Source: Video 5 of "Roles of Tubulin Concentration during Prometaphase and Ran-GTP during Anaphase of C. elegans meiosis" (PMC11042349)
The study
The authors film female meiosis inside living, anaesthetised C. elegans worms and ask how spindles assemble without centrosomes, testing the Ran pathway and the distribution of soluble tubulin.

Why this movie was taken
To follow tubulin that cannot form microtubules, without drugs, in a meiotic embryo. Green is GFP::TBA-2(T349E), a mutant alpha-tubulin that can pair with beta-tubulin but cannot polymerize. Red is mCherry::histone, marking chromosomes. No drug or depletion is described for this movie. Spinning disk confocal, single panel; the printed clock runs from 0 to 61 min over 62 frames, about 1 min apart. No scale bar is visible in the frames seen.

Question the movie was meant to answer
How is unpolymerizable tubulin distributed between the region around the chromosomes and the rest of the cytoplasm during the meiotic divisions, and does this change over time?

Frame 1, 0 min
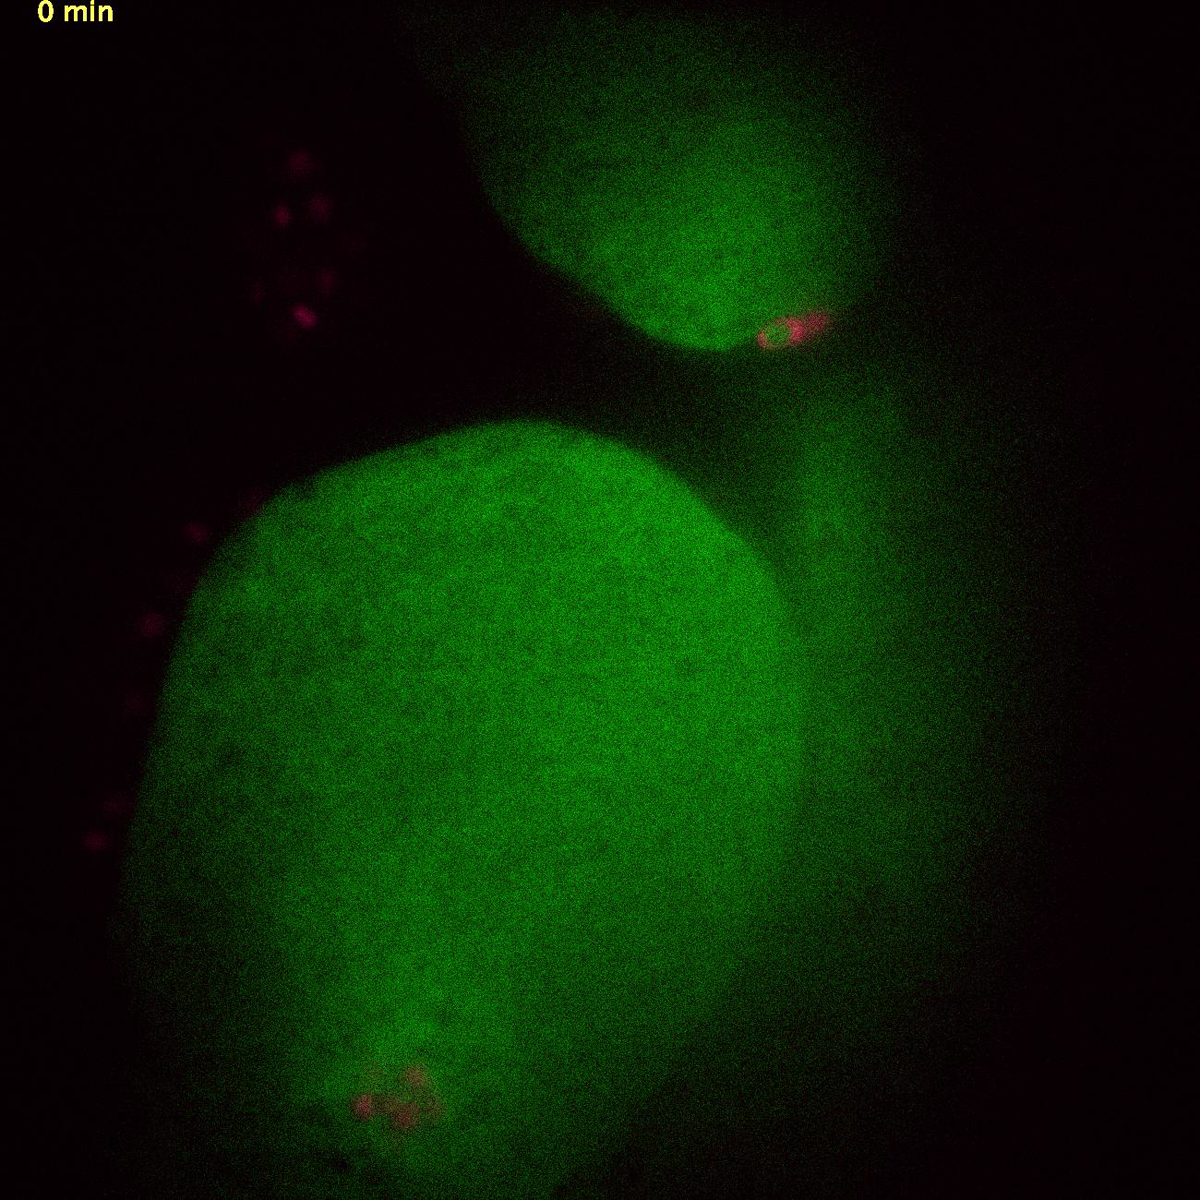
The large cell is most likely a newly fertilised C. elegans embryo in female meiosis, although a −1 oocyte cannot be excluded from one frame. Such oocytes carry six bivalents and lack centrosomes, so microtubules must assemble around the chromosomes themselves. In normal embryos two divisions follow, each discarding a chromosome set into a polar body, before the remaining maternal set forms a pronucleus. Microtubule assembly depends on local tubulin supply, and GFP::TBA-2(T349E) isolates that variable: because the mutant cannot polymerize, any enrichment near chromosomes must reflect soluble dimers retained, bound or less excluded there, rather than spindle microtubules.

At 0 min the embryo's chromosomes are condensed, and mCherry::histone shows several separate bodies clustered near one end of the cell, without a nuclear outline. That fits early meiosis I, probably after nuclear envelope breakdown, but the exact stage is uncertain. Mutant tubulin fills the cytoplasm with no fibres or spindle shape, as expected for soluble protein, and is no brighter around the chromosomes than further in. A neighbouring cell, probably an older embryo, also contains the tubulin; the compact, intense histone body at its edge, too small for a germ-cell nucleus, is probably a polar body. The histone dots outside the embryo are probably sperm.

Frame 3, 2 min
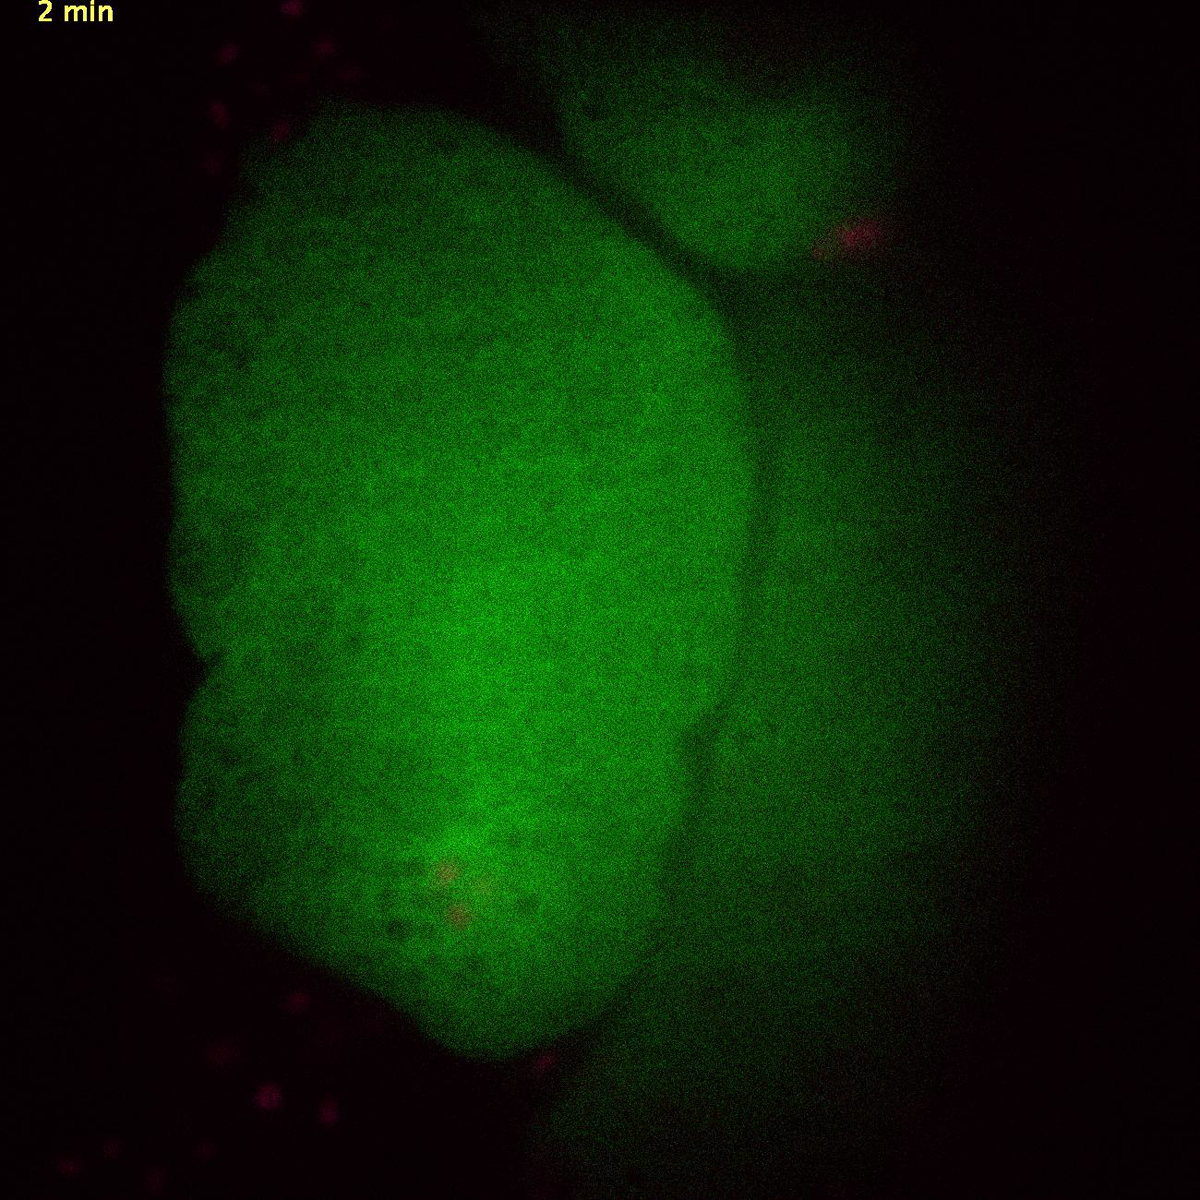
The large cell is probably a fertilised embryo being squeezed out of the spermatheca by contractions of its smooth-muscle-like wall, although entry at ovulation is not formally excluded. At 1 min a rounded lobe bulges from the end opposite the chromosomes; by 2 min the cell is elongated, has pushed toward the older embryo beyond it, and is notched on both flanks. Compact histone dots, probably sperm, now lie at both ends. Sperm behind the trailing end favour exit, because an oocyte entering the spermatheca would meet its sperm ahead. The chromosomes trail, as expected: in C. elegans the meiosis I spindle assembles at the end opposite the site of fertilisation [PMC11288632]. No sperm entry is visible.

The chromosomes remain condensed and separate, moving with the cytoplasm. Five or so bodies at 1 min become about three at 2 min, most likely because some left the focal plane. Mutant tubulin looks somewhat brighter around them, with small dark spots nearby that are probably tubulin-excluding organelles, but the difference is only about a tenth and the brightness spreads well beyond the chromosomes, so specific enrichment remains unproven.

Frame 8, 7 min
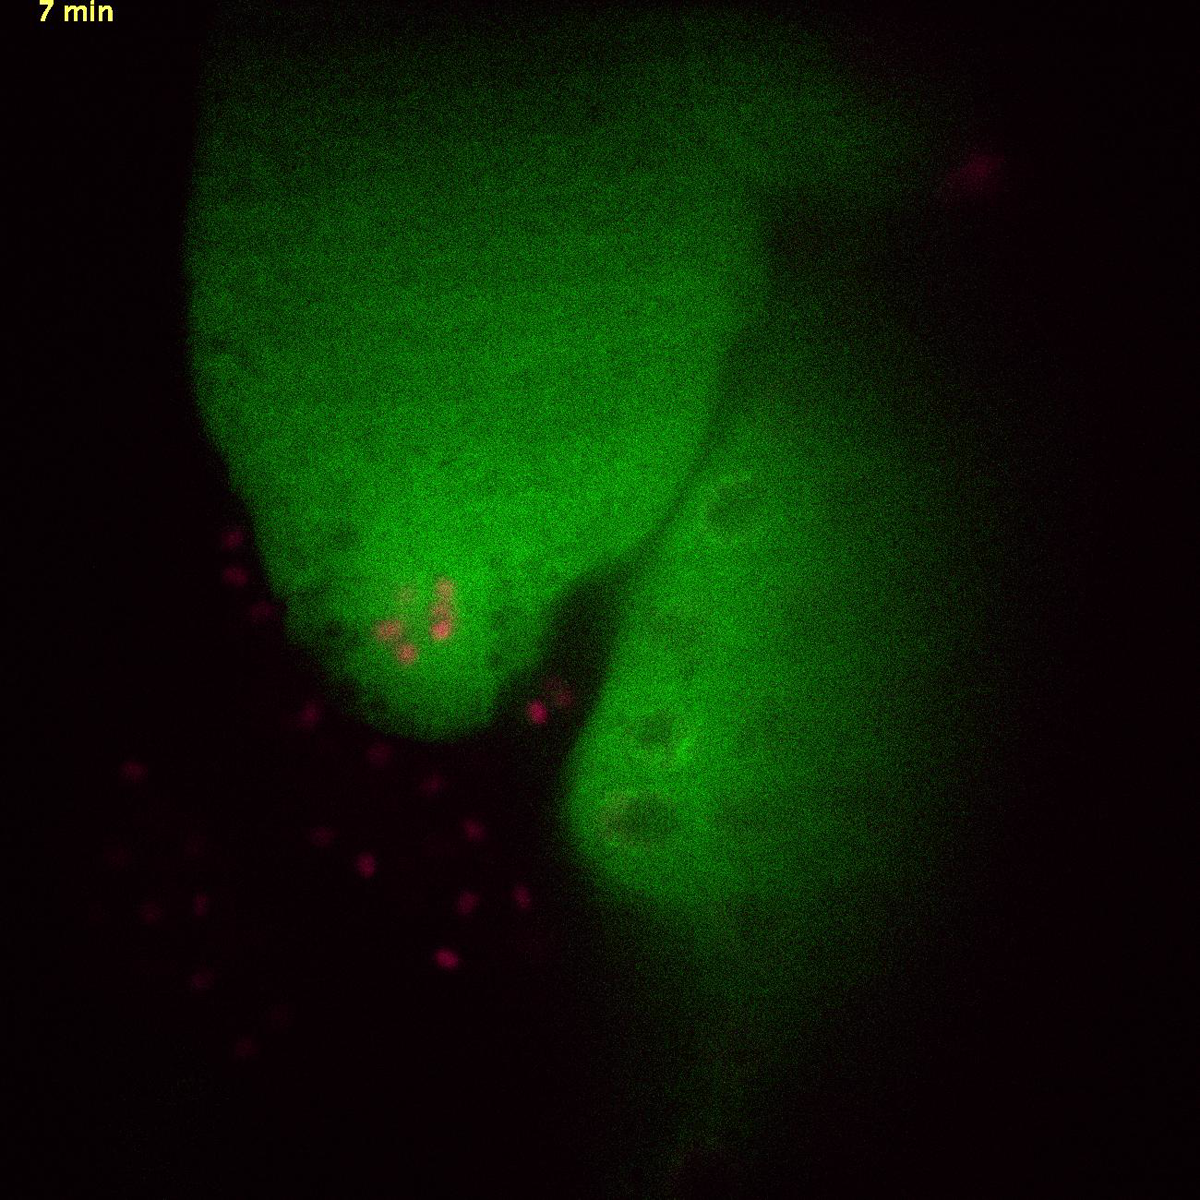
The cell is most likely being expelled from the spermatheca into the uterus, chromosome end last. From 2 to 6 min its leading end creeps forward out of view while shallow notches come and go along its flanks. Between 6 and 7 min it lurches ahead and its rear narrows to a blunt tip, leaving sperm in the vacated lumen, while the older embryo ahead barely moves. Spermathecal contraction pushing against an open exit valve would explain this, and favours the fertilised-embryo reading over ovulation, though sperm entry remains unseen.

At least five separate histone bodies reappear at 7 min, so the earlier low counts reflected focus. They fit bivalents before anaphase I. Mutant tubulin is about a quarter to a third brighter around them at 3 to 4 and 7 min than in more distant cytoplasm, but hardly so at 5 to 6 min. The dark, probably organelle-filled spots lie mostly outside the bright patch. That modestly strengthens the case for local enrichment, perhaps because fewer organelles leave more room for soluble dimers. Beside the embryo, a tubulin-containing tissue holds an array of evenly sized round nuclei that exclude tubulin and carry a faint peripheral ring of mCherry::histone. It is probably an overlapping arm of the germline, whose nuclei carry this histone marker.

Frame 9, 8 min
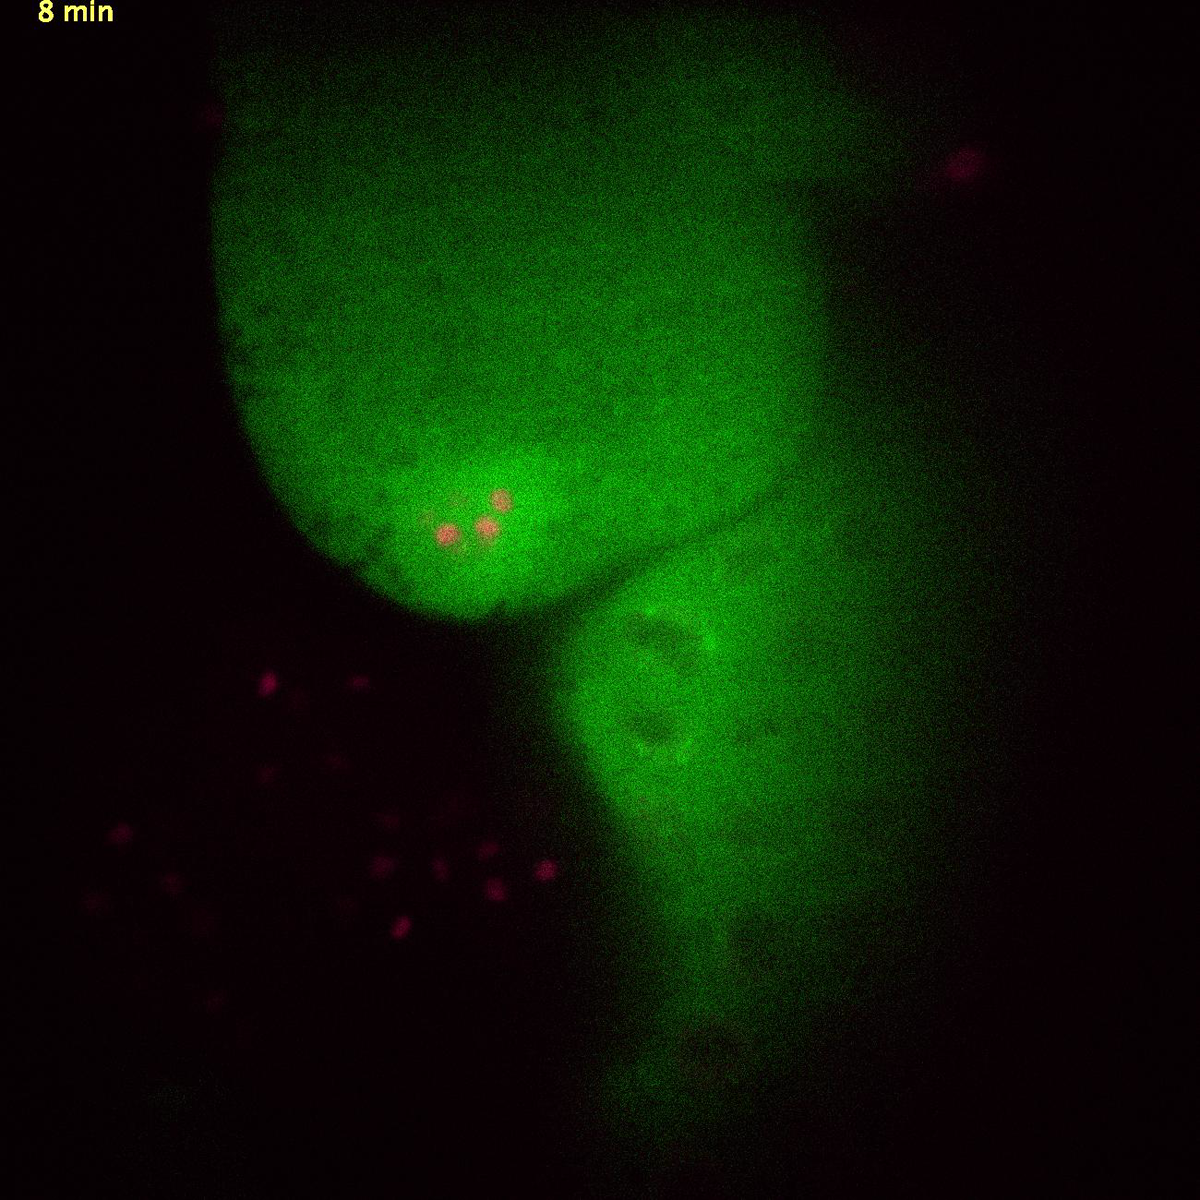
The embryo has most likely cleared the spermathecal exit, because the squeeze on its rear has gone. In one minute the narrow, blunt tip has relaxed into a broad dome and drawn further away from the sperm, which stay behind in the lumen. Cortical tension and internal pressure would round the cell once the valve stopped gripping it. The germline arm beside it, recognised by its histone-ringed nuclei, now lies against the rear flank and closes the gap where sperm sat at 7 min; it is a neighbour and not part of the exit itself.

The chromosomes travel forward with the cytoplasm. Three bodies are sharp and about two faint, probably through a focus shift, and there is no sign of anaphase separation. Mutant tubulin now forms a more distinct oval zone around them, roughly 1.8 times as bright as the cytoplasm further in. It is wider than the chromosome cluster and without fibres, while small dark spots remain mostly nearer the cortex. This supports local enrichment of soluble dimers, although a better-centred focal plane could account for some of the sharper contrast.

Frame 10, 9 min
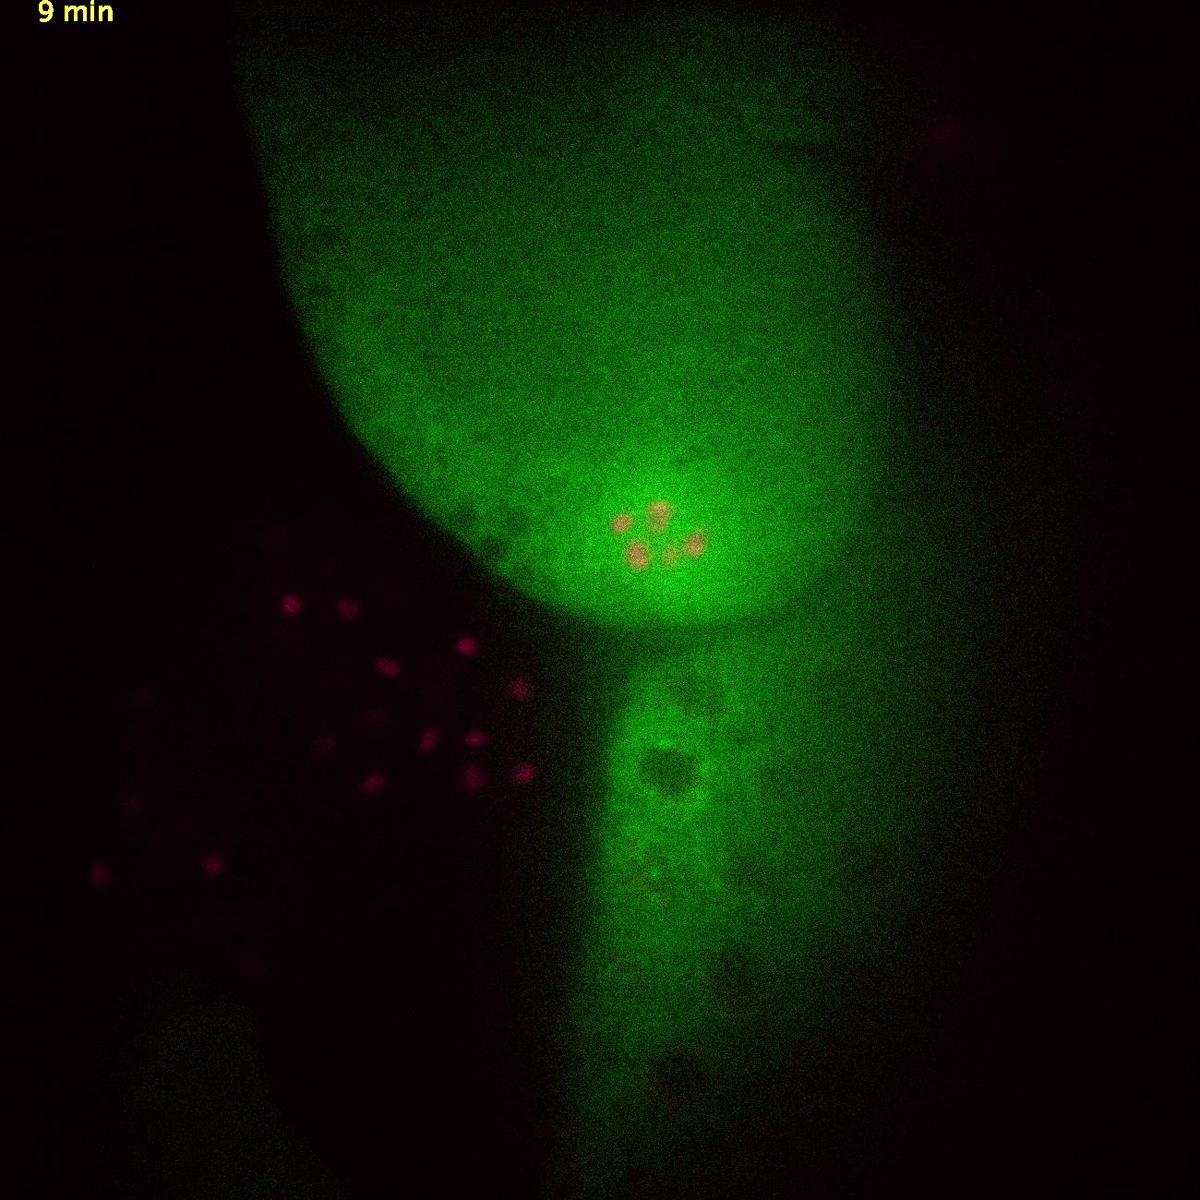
The embryo is probably still being repositioned by the gonad around it, now sideways as well as away from the spermatheca. In one minute its rounded rear and chromosomes swing together toward the adjacent tissue. Sperm in the lumen advance as a group toward the embryo, while the tissue nuclei shift the opposite way. These opposing movements argue against simple stage drift and fit spermathecal contraction or recoil, although whole-worm motion may contribute.

The chromosomes are still condensed, and about five or six bodies now share the focal plane in a loose cluster. That fits the six bivalents expected in meiosis I, with no sign of segregation. Mutant tubulin stays brightest around them after this large displacement, so the zone belongs to the cytoplasm travelling with the chromosomes rather than to a fixed illumination pattern. It grades smoothly outward toward the rear cortex, without fibres, while small dark spots remain on the flank. Out-of-focus signal from the overlapping tissue may exaggerate its extent.

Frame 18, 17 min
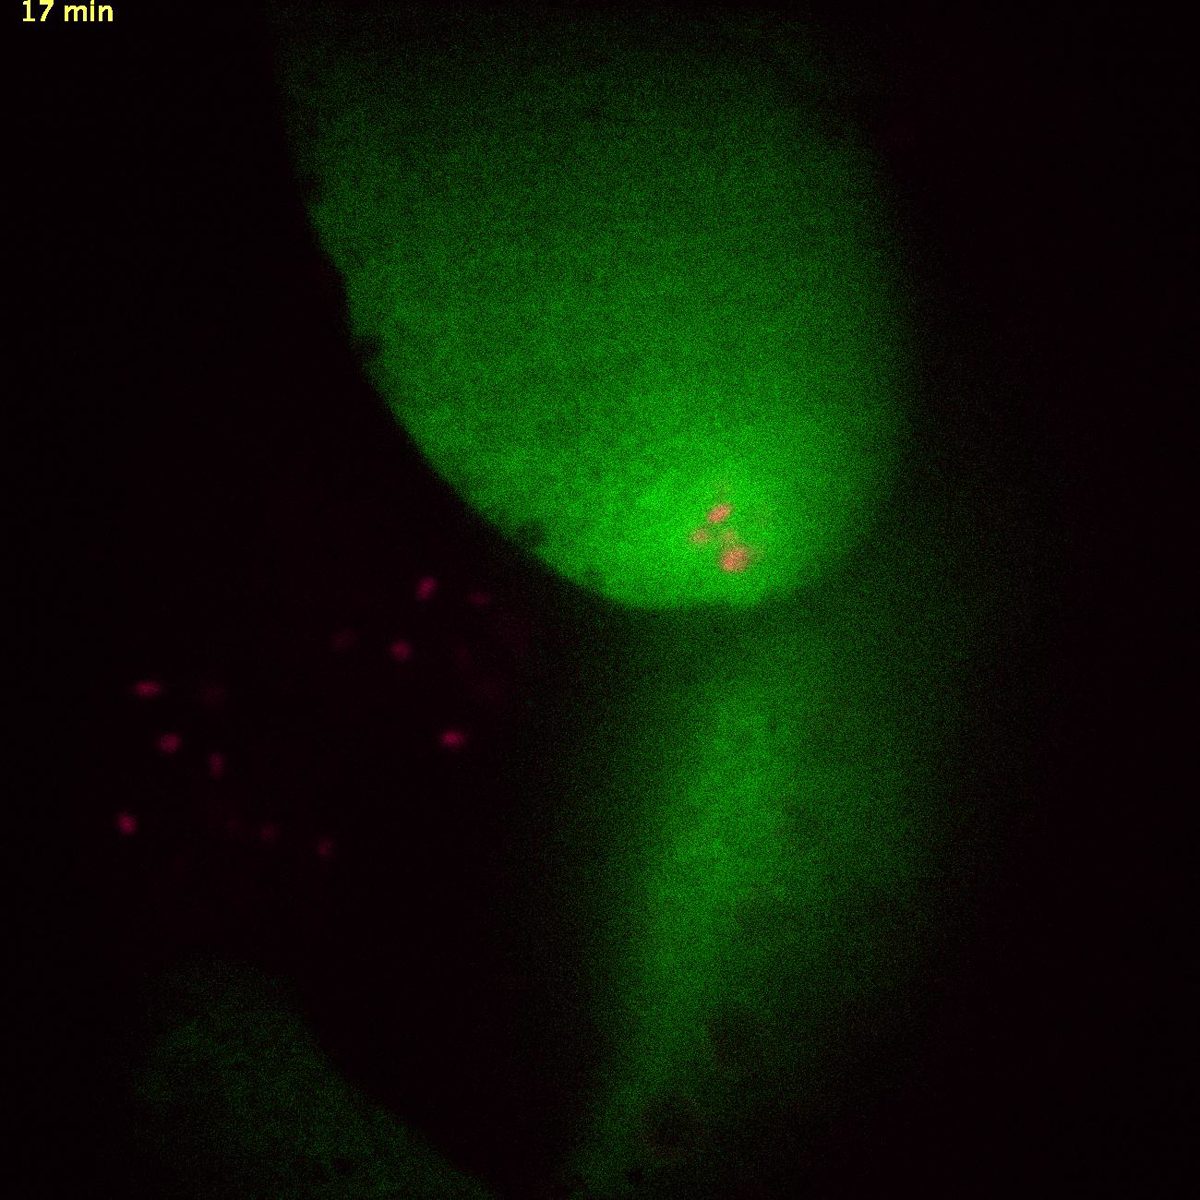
The meiotic chromosomes are probably being reoriented or moved in depth inside a now nearly stationary embryo. From 10 to 13 min mCherry::histone resolves about six or seven bodies in a loose rosette, which fits bivalents seen roughly end-on; a count above six could mean that some bivalents show two lobes. They then fade, with only one clear body left at 16 min, although sperm and neighbouring nuclei stay sharp, so the chromosomes themselves must have left the focal plane. At 17 min about four bodies return as a tighter, elongated cluster nearer the opposite flank, but the focus has shifted by then. In other C. elegans embryos the meiosis I spindle shortens and rotates before anaphase. That could explain this, but no spindle or separating sets are visible.

Mutant tubulin remains enriched in a broad, fibre-free zone that moves with the chromosomes and persists when most are out of focus. Soluble dimers therefore occupy the surrounding cytoplasm, not just chromosome surfaces, with no clear sustained change in enrichment.

